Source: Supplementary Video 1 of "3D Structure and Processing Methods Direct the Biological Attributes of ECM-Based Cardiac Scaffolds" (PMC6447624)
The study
The authors make three scaffolds from the same material, decellularized pig heart matrix (pcECM): a directly cut patch (D-patch), an electrospun patch (ES-patch) and an injectable-type hydrogel. They compare their composition, structure and mechanics, and how human mesenchymal stem cells and human induced pluripotent stem cell-derived cardiomyocytes (hiPS-CM) behave on them in culture.

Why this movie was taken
It is one of three videos, cited together, of hiPS-CM seeded on the pcECM scaffolds (30,000 cells per well, at day 17-21 of differentiation). The caption does not say which scaffold is shown; by the paper's usual order it may be the D-patch, but this is unsure. One panel, no labels. It looks like ordinary light imaging without a fluorescent marker; the imaging method is not stated. No electrical pacing is mentioned for these videos. Time in culture when filmed, frame interval and scale are not given.

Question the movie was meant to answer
What contractile activity, if any, do the seeded cells show on this scaffold, and if there is movement, where is it, how is it timed, and is it coordinated across the field?

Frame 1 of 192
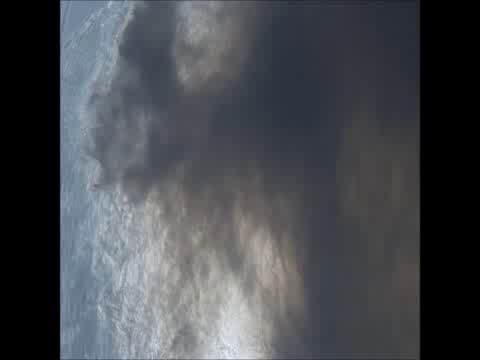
The system is a culture of human iPS-derived cardiomyocytes on decellularized pig heart matrix, a collagen-rich scaffold that has no living muscle of its own, so any active pull must come from the seeded cells. At 17-21 days of differentiation such cells are immature and usually fire spontaneously: each action potential lets calcium in, the sarcoplasmic reticulum releases more, and myosin pulls on actin until calcium is pumped away. Gap junctions can pass the beat between neighbours, while integrin adhesions transmit the force to the matrix. The movie therefore asks whether the cells beat, whether they are coupled into one tissue, and whether they grip the scaffold firmly enough to deform it.

Here the matrix forms a thick, ragged-edged mass beside a thinner, clearer zone, and its dense parts block the light while thinner parts show a wavy, fibrous texture. That thickness and fibre texture would fit a cut slab of native matrix, though the scaffold type stays uncertain. Individual cardiomyocytes cannot be told apart from the matrix, so their number, spread and alignment are unknown. A single frame cannot show whether the construct is relaxed or mid-contraction; the free edge and the textured fibres beside it will be the most sensitive reporters of any beat.

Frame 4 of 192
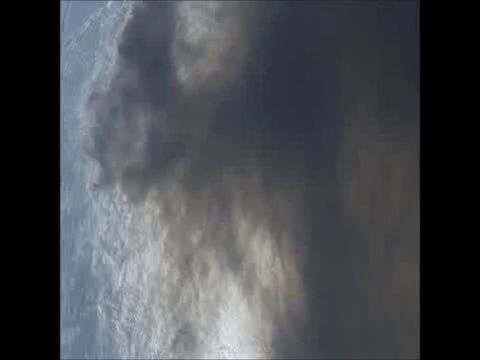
The construct makes no clear beat over these four frames. The ragged free edge, the lobe of dense matrix beside it and the thin window inside it edge slightly toward the clear zone at the very start, the fibrous zone follows by less, and all then hold still. The shift is small, but the texture beyond the edge does not share it, so it may be a real relaxation of the matrix rather than a compression effect.

A nearly still scaffold is what relaxed cardiomyocytes would give between beats, with calcium returned to its stores and myosin detached from actin. It would equally fit cells holding tension partway through a contraction, or cells that are silent, too sparse or too weakly attached to bend such a thick matrix. Four frames cannot separate these, so the opening position should not yet be taken as the resting shape; only its relation to later positions can show whether it is slack or loaded.

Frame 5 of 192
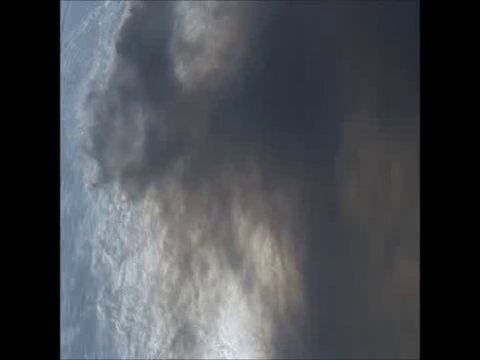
The construct makes its first clear movement, and it looks like recoil: the dense lobe, its ragged margin and the bright thin window move together toward the clear zone and upward within a single frame step. The fibrous zone rises with them by roughly half as much, while the texture beyond the edge stays in place. That gradient argues against a stage or camera shift.

Cardiomyocytes shortening inside the scaffold would be expected to draw a free edge inward, so an edge moving outward more naturally marks release, with calcium pumped away, crossbridges detached and stretched matrix springing back from tension already present when the clip began. The slight outward step in the opening frames points the same way. A pull by cells elsewhere dragging the lobe outward, or a fluid disturbance, could also give one displacement. An inward pull followed by return to this position would support contraction; this step alone shows neither rhythm nor coupling.

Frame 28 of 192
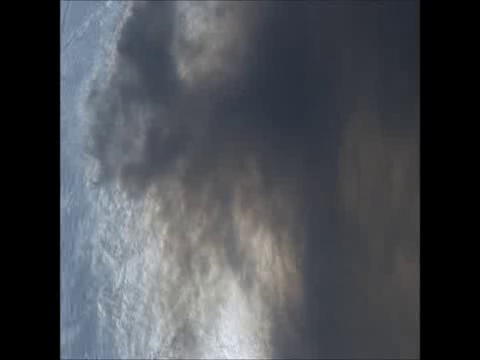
The construct first finishes relaxing and then contracts. At frame 7 the lobe makes a second, smaller outward and upward step, so the release begun at frame 5 was graded. It then rests almost motionless until about frame 25. At frame 26, and more strongly at frame 28, the ragged margin, dense lobe and thin window are drawn inward, away from the clear zone. The fibrous zone rises at the same time, while the texture beyond the edge hardly moves.

An edge retracting toward the scaffold's bulk after a rest is what shortening cardiomyocytes would produce if they pulled through attached matrix, so this is probably the early part of a contraction, building over a few frames as calcium activates more crossbridges. The lobe moves mainly inward and the fibres mainly upward, so the matrix is deforming rather than sliding as one piece. The opposite direction of the opening release favours intermittent beating over drift, but it does not establish a rhythm, and passive motion remains possible.

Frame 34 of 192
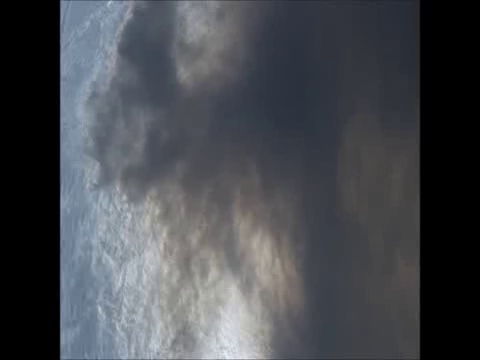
The construct now reaches the fuller part of its contraction, and the direction of pull swings downward. The inward position of the lobe is kept from frame 28, but between frames 32 and 34 the dense lobe, the thin window and the fibrous zone all slide down together, while the texture beyond the free edge stays put. The slide carries the matrix well below its resting level, so the scaffold is farther from its relaxed shape at frame 34 than at frame 28. That argues for rising tension rather than the start of relaxation.

Cardiomyocytes would at this point have high calcium and many attached crossbridges. An inward pull that turns downward could come from cell groups shortening one after another, or from one group pulling through matrix of uneven stiffness and fibre direction. The fibres and the lobe move by nearly equal amounts, which shows that they are mechanically joined. The matrix alone could do that, so it is not evidence of electrical coupling.

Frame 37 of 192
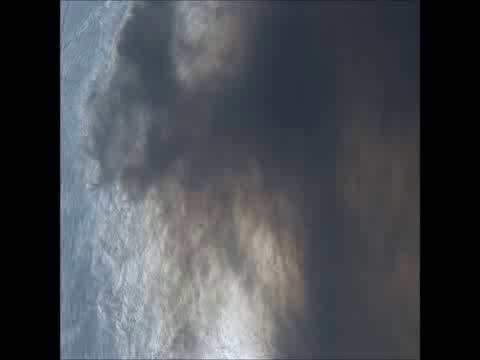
The construct begins to relax: at frame 36 the dense lobe, the thin window and the fibrous zone rise together, undoing roughly half of the downward slide seen by frame 34. The ragged margin remains drawn inward, so the recoil is only partial, and nothing further shifts at frame 37 except coarser texture from compression.

This fits cardiomyocytes whose calcium is falling, with some crossbridges already detached and others still carrying load, so that the stretched matrix regains its shape in steps. The fibres beside the dense matrix also shift inward as they rise, which suggests that different parts of the matrix unload along different directions. A second group of cells pulling upward could give a similar movement. The coming test is whether the margin also moves outward to the position it held before frame 26; if it does, the sequence of inward pull, downward swing and return would form one contraction cycle.

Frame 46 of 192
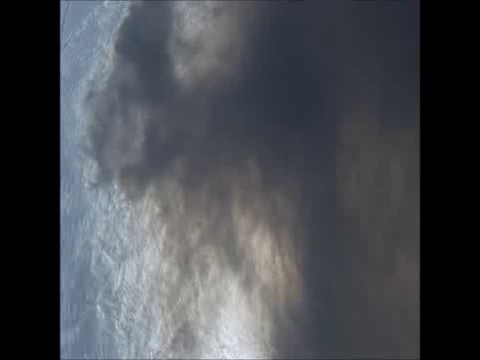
The construct completes its recoil, probably as cardiomyocytes release the last of their tension and the stretched matrix springs back. The partly relaxed position is shown unchanged from about frame 37 through frame 45; at frame 46 the ragged margin, thin window and dense lobe shift together toward the clear zone and upward, and the fibrous zone follows by about half as much. The texture beyond the edge stays put, so the scaffold itself moved.

The matrix returns almost exactly to the position it held between frames 7 and 25. Inward pull, downward swing, partial recoil and full return therefore form one closed cycle, as expected of a contraction with an elastic restoring force, and harder to explain as drift or settling. The path out and back differs: the lobe was pulled inward first and down second, but returned along a straighter diagonal. The image is unchanged for several frames and then jumps in one step, so the clip may repeat images; how long tension was really held is uncertain. One cycle does not yet give a rhythm.

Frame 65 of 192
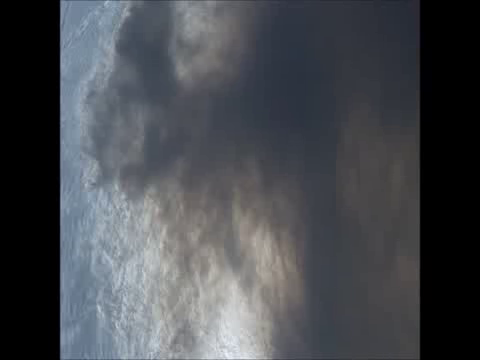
The construct rests only briefly and then moves again, probably as its cardiomyocytes start another contraction. At frame 52 the ragged margin, dense lobe and thin window are drawn inward while the fibrous zone rises, the same combination that opened the pull at frame 28 but about three quarters as large. At frame 59 most of this is undone, and by frame 65 the lobe lies slightly inward of its earlier resting place. The texture beyond the edge stays put throughout.

No downward swing appears this time. Either the contraction was weak, with less calcium released or fewer cells taking part, or the clip does not show its peak: the image is frozen from frame 52 to 58, so whatever happened in between is hidden. The early phases at frames 26 and 52 lie about 26 frames apart, which supports repeated activity of the cells but is a single interval. Shared movement shows a linked matrix, not electrical coupling.

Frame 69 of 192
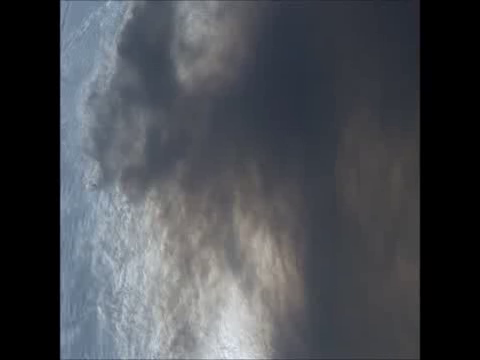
The construct is pulled again, most likely by a full contraction of its cardiomyocytes. Between frames 68 and 69 the ragged margin, dense lobe and thin window move inward and strongly downward, and the fibrous zone slides down with them by about three quarters as much. The texture beyond the edge stays nearly in place.

The new position closely matches the peak at frame 34, not the early inward-and-up phase at frames 28 and 52. The cells have therefore reached full tension within one displayed step, and the rise was probably not shown, since the image had been frozen just before. Reaching the same loaded shape twice suggests that the same cells pull through the same matrix path, with adhesions intact, and makes a random disturbance less likely. This peak comes 35 frames after the first one, but with a weaker or only partly shown event between them at frame 52 the underlying rhythm is not clear. Movement of lobe and fibres together shows mechanical linkage, not electrical synchrony.

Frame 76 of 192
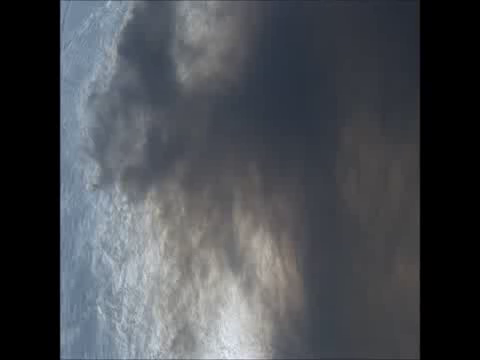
The construct stays in its pulled, downward-shifted position over these frames, so the cardiomyocytes may still be holding the tension shown at frame 69. The ragged margin, the knob at its lower end, the thin window and the dense lobe's lower margin all keep their places. A coarsening of texture around frame 73 is compression and brings no displacement.

In cardiomyocytes generally, a long action potential plateau keeps calcium entering and crossbridges cycling, and slow calcium reuptake, common in immature cells, prolongs force. Slow recoil of the soaked matrix could add to the delay. The picture is nearly identical from frame to frame, however, so it may be a repeated image, and the hold is not a reliable measure of how long the muscle cells stayed active. In the first cycle, where the position was renewed every second frame, the peak at frame 34 had already begun to fall by frame 36. The return path, when shown, should tell more than the length of the hold.

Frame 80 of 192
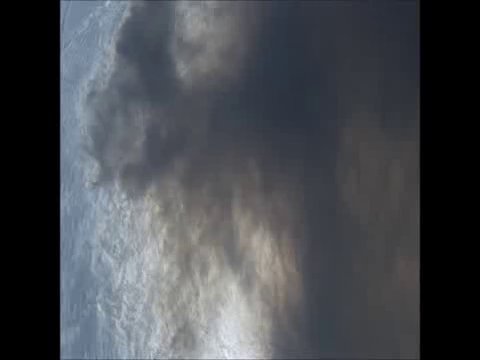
The construct leaves its loaded position, but it does not return straight to rest. At frame 80 the dense lobe, thin window and fibrous zone move strongly upward, undoing the whole downward part of the pull and rising above the resting level, whereas the ragged margin gives back only about half of its inward shift. The texture beyond the edge stays nearly in place.

Cardiomyocytes releasing tension would explain the large upward return. Yet the earlier recoil ran diagonally outward and upward, without lifting the fibres above rest, and the position now shown is instead close to the early inward-and-up phase of frame 52. The simplest reading is that relaxation took place without being displayed and a new contraction is already starting. An elastic overshoot of the matrix, or a second group of cells pulling upward, could also give it. The next positions should help: a downward swing would favour a new contraction, an outward return alone would leave the question open. Electrical coupling remains untested.

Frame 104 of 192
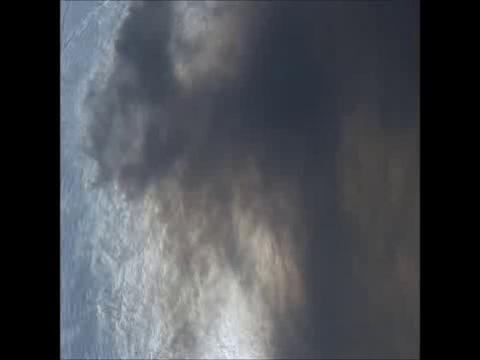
The construct reaches its resting position only late in this interval. From frame 80 to about frame 102 the ragged margin and dense lobe stay drawn partly inward and the fibres stay raised, with a slight sinking of the fibres at frame 95. At frame 103 the margin, lobe and thin window move outward together and come back to the place they held before the earlier pulls, where they remain at frame 104.

This outward return is the release step of the cells: calcium is cleared, crossbridges detach and the matrix takes up its unloaded shape. No downward swing was displayed after frame 80, so this may have been a weak contraction, as at frame 52, a full one whose peak was not shown, or the slow last part of the previous relaxation. The image is frozen for most of the interval, so about 20 frames partly inward should not be read as 20 frames of sustained force. The return to the same rest position again supports elastic recoil; coupling between cells remains unseen.

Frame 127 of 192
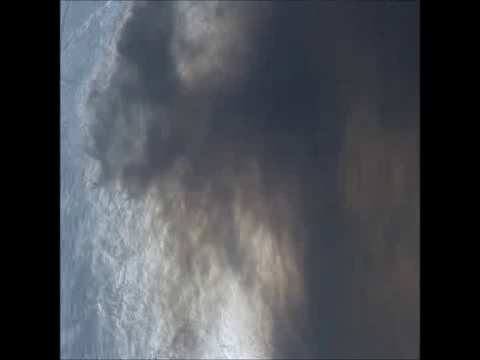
The construct rests, then begins another clear inward pull as its cardiomyocytes contract again. From frame 103 the lobe stays near its outward position, with only slight shifts at frames 112 and 116. At frame 126 the ragged margin, dense lobe and thin window are drawn inward by at least as much as in the first pull and the fibrous zone rises; the position is kept at frame 127. The texture beyond the edge stays put.

The position closely matches frames 28 to 31, the early part of the first contraction, so the cells have taken the matrix along the same path again. Early-phase positions have now appeared at frames 26, 52, 80 and 126, unevenly spaced. Immature pacemaker-like activity that takes a variable time to reach threshold would explain this, as would weakly coupled groups taking turns, but beats hidden while the displayed image was frozen could make a steadier rhythm look irregular. The repeated path makes an outside disturbance less likely without excluding it.

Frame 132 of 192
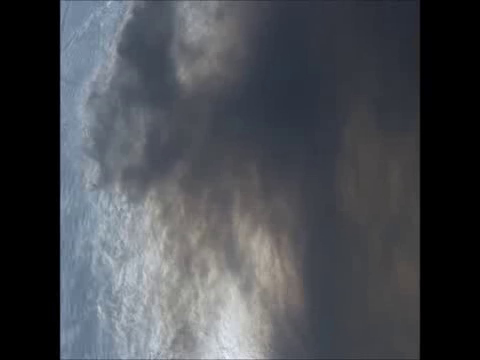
The contraction reaches its fuller phase: at frame 132 the dense lobe, thin window and knob swing strongly downward while the lobe stays drawn inward. The fibrous zone slides down by nearly as much, and its part nearest the opaque matrix also shifts somewhat toward the clear zone. The texture beyond the free edge hardly moves, so the construct itself deforms.

The scaffold again arrives at the loaded shape seen at frames 34 and 69. An inward-and-up start followed by a downward swing is therefore a recurring sequence rather than a change of force peculiar to this event. Cell groups shortening in succession could produce it; in hiPS-cardiomyocyte sheets beating spontaneously, contraction has been seen to start from several sites (PMC7511828). One group pulling through matrix of uneven stiffness and fibre direction would also suffice. The wide, simultaneous slide of lobe and fibres shows that the matrix carries force across much of the textured field, but it cannot tell whether distant cells fire together.

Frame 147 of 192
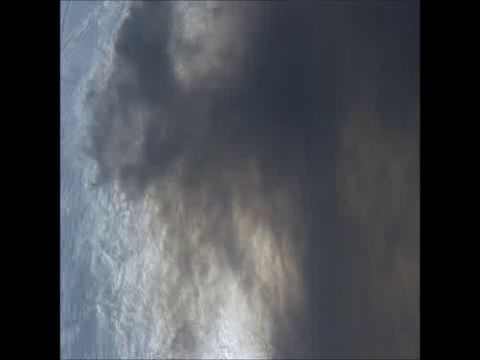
The construct relaxes in two steps, as its cardiomyocytes clear calcium, myosin lets go of actin and the strained matrix springs back. At frame 141 the dense lobe, thin window and fibres rise, undoing about half of the downward swing, and the margin eases slightly outward. At frame 147 they move outward and upward again and reach the resting position; the fibrous zone rises with the lobe, by somewhat less. The texture beyond the edge shifts little.

This repeats the two-stage recoil of frames 36 and 46, through nearly the same intermediate shape, so graded unloading is a regular part of the cycle. Early pull, loaded shape, partial recoil and rest have now been shown twice in that order and end in the same resting place. This strengthens a contractile reading over a passing disturbance, which would have no reason to retrace the same closed path. The clip freezes between steps, so neither the time under tension nor the speed of recoil can be measured. The shared recoil shows linked matrix; electrical coupling remains unknown.

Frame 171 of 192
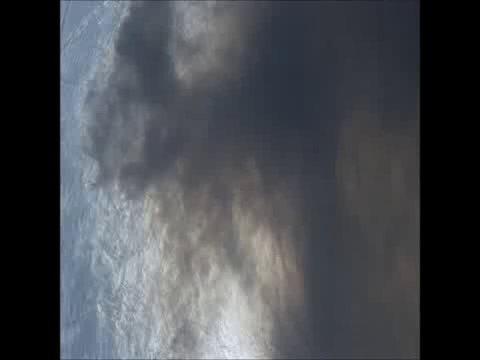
The construct rests in its outward position after this contraction, most likely with its cardiomyocytes relaxed and the matrix at its elastic balance. The ragged margin, the knob and the thin window stay close to where the recoil left them at frame 147. The fibres sink very slightly at frame 153, and at frame 162 the lobe edges inward and the fibres rise, by only about a quarter of a full pull. Texture coarsens around frame 159 without displacement, which is compression rather than contraction.

The lobe has now come back to this same place after several pulls, which supports it as the unloaded state. The small shift at frame 162 is too weak to count as a beat; slow creep of soaked matrix or low-level tension in some cells could cause it. The pause shown is about 24 frames, but the image is renewed only now and then, so a brief contraction could pass unseen. Stillness adds nothing about electrical coupling.

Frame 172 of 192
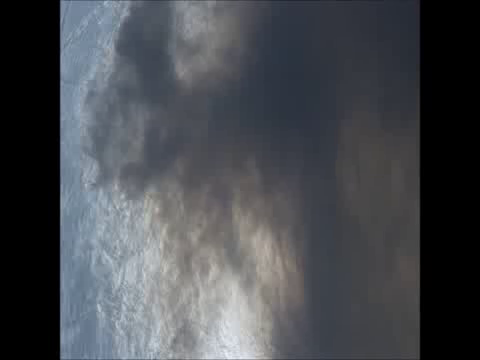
The construct stays in its outward resting position across this single frame step, so its cardiomyocytes show no new contraction strong enough to move the matrix. The ragged margin and the knob keep their places against the clear zone, and the upper fibres keep their spacing. Faint differences in the thin window and the deeper fibres are no larger than compression changes and do not form a shared displacement, so I do not count them as the start of a pull.

One more still frame barely lengthens the rest, and it fits a slow approach to firing threshold, simple inactivity or a repeated image. A new contraction would need the margin and window to retreat together, as before. The rhythm and the electrical coupling remain undetermined.

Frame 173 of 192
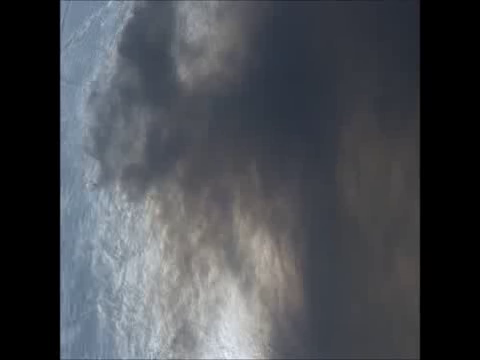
The construct is pulled again, most likely because its cardiomyocytes have reached firing threshold and calcium has switched on crossbridge cycling. Within one frame step the ragged margin, dense lobe and thin window move inward and downward together. The fibrous zone also slides down, by about half as much, with the part nearest the opaque matrix moving most; the texture beyond the edge stays nearly in place. This is the shared displacement missing at frame 172.

The position already lies close to the loaded shape of frames 34, 69 and 132, so the early inward-and-up phase was passed without being displayed, as at frame 69. The apparent suddenness is therefore not evidence of an unusually fast twitch or of an outside knock. The previous clear pull began at frame 126, about 47 frames earlier, although an unseen beat in between cannot be excluded. A further downward swing and a diagonal recoil would complete the familiar cycle; electrical coupling remains untested.

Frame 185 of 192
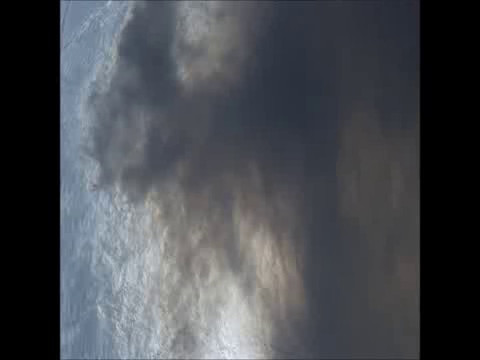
The construct remains under tension and settles a little farther down, probably because its cardiomyocytes are reaching full force. The position shown at frame 173 is kept through frame 180. At frame 181 the knob, the dense lobe's lower margin and the fibrous zone slide slightly down together, the fibres a little more than the lobe, and they stay there through frame 185; the thin window and the background beyond the edge shift little.

With this step the matrix matches the loaded shape reached at frames 34 and 69, and nearly that of frame 132, so the same mechanical end point recurs. Cells pulling through matrix of uneven stiffness, or cell groups contracting in sequence, would both explain the late downward part, and the shared shift cannot separate these or show electrical coupling.

No outward and upward recoil has followed yet. The image is frozen for most of this stretch, so about 12 frames in the pulled position need not equal 12 frames of sustained contraction; a fourth full pull is supported but its cycle is incomplete.

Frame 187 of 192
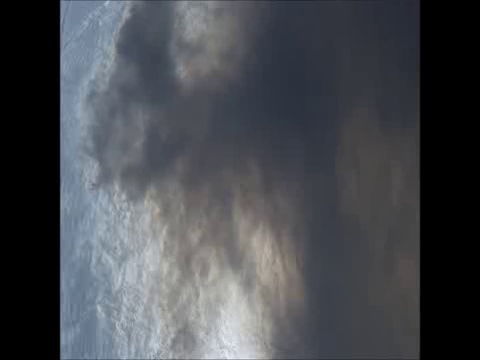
The construct now starts to release this pull, most likely as cardiomyocytes return calcium to stores, crossbridges detach and the strained matrix springs back. At frame 187 the ragged margin, dense lobe and thin window move toward the clear zone and upward, and the fibrous zone rises with them by about two thirds as much. The texture beyond the edge stays nearly in place, so this is recoil of the scaffold rather than a camera shift.

The recoil is well advanced but incomplete: the matrix has recovered more than half of the way and still lies inward of its resting position. It sits on the same diagonal return path as frame 5 at the start of the clip, and the shape is almost the same. Partial unloading fits muscle cells relaxing gradually as calcium falls, with the viscous, soaked matrix following, rather than an external push that is simply removed. A further outward step to the rest position would complete the cycle. Electrical coupling remains untested.

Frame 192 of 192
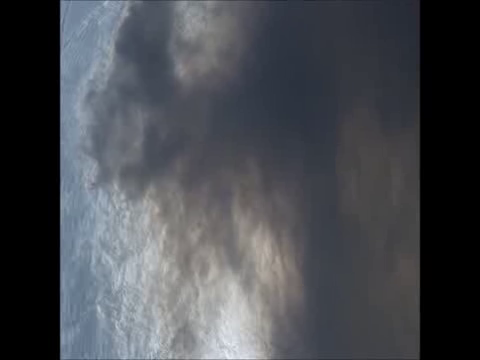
The construct finishes relaxing as the movie ends. After frame 187 the ragged margin, dense lobe and thin window move farther outward and slightly upward at frames 189 and 191, with the fibrous zone following weakly, and they arrive at the usual resting position. Seen at this finer spacing, relaxation is graded, as expected when calcium falls and crossbridges detach progressively in cells pulling on soaked, elastic matrix.

Over the whole movie the matrix reached its loaded shape, inward and down, by frames 34, 69, 132 and 181, and was already loaded in the opening frames. Further inward-and-up positions at frames 52 and 80 probably belong to weaker or only partly displayed contractions. Each movement followed the same closed path: inward and up, then down, then a diagonal return to the same rest. This is best explained by spontaneous beating of cells that grip the matrix firmly enough to bend it, though without an unseeded control an outside disturbance remains possible. Lobe and fibres took part together, but linked matrix could do that without electrical coupling, and uneven renewal of the image leaves the beat rhythm unresolved.

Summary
Human iPS-derived cardiomyocytes were seeded on decellularized pig heart matrix, which has no living muscle. When such cells fire, calcium starts crossbridge cycling, and adhesions pass the force to the matrix. Elastic recoil then restores its shape as calcium is cleared.

The matrix was already loaded at the start and relaxed in steps at frames 5 and 7. Four clear contractions followed. Where the images are renewed closely, the cycle is: the free edge and dense lobe are drawn inward while the fibrous zone rises (frames 26-28), everything swings downward to a loaded shape (frame 34), part of this recoils (frame 36), and a diagonal return to rest follows (frame 46). The same loaded shape recurred by frames 69, 132 and 181, the early phase at frame 126, and returns to rest at 103, 147 and 187-191. Smaller inward-and-up positions at frames 52-58 and 80-102 probably show weak contractions, or full ones whose peak was not displayed. The background beyond the edge stayed nearly still, so the scaffold itself deformed. Individual cells could not be seen, so their role is inferred from the motion.

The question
The movie answers the question partly. It shows recurrent movement along one repeated closed path, best explained by spontaneous contraction. Inward motion is strongest at the dense lobe, its ragged margin and the thin window; the downward swing involves the fibrous zone almost as strongly as the lobe. These parts move in the same displayed steps, so the textured field is mechanically coordinated, but the opaque matrix has too little detail to judge, and linked matrix alone could give shared motion without electrical coupling. Loaded shapes are about 35, 63 and 49 frames apart, but the clip repeats images for many frames at a time, so beats may be hidden and neither regularity, beat duration nor rate can be measured. Without an unseeded control, an outside disturbance is not excluded, though a retraced path makes it unlikely.

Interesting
1. The long holds and sudden releases are probably not physiological. Where images are renewed every second frame (frames 1-7, 26-36 and 187-191), pulls and recoils are graded; a companion clip from the same study likewise shows gradual beats of about 12-14 frames where it is renewed closely and frozen positions elsewhere. I am fairly confident of this. Uncompressed high-speed video with calcium imaging would give the true time course, and a myosin inhibitor such as blebbistatin would test the contractile cause.

2. The contractions look unevenly spaced. Pacemaker-like activity may reach threshold after variable delays, or weakly coupled groups may compete to lead; equally, a steadier rhythm could be undersampled. Confidence in true irregularity is low. Longer recordings at a known frame rate with voltage dye, with and without pacing, would separate these.

3. The matrix goes out by one path, inward and then down, and returns by another, straighter one, cycle after cycle. Cell groups may contract in sequence, as when contraction starts from several sites in a spontaneously beating hiPS-cardiomyocyte sheet (PMC7511828), or force may be steered by fibre direction, which affects twitch stress in seeded decellularized pig myocardium (PMC5004193). I am fairly confident of the path, not of its cause. Motion tracking combined with calcium maps, fibre imaging, local stiffness measurement and connexin-43 staining would distinguish them.

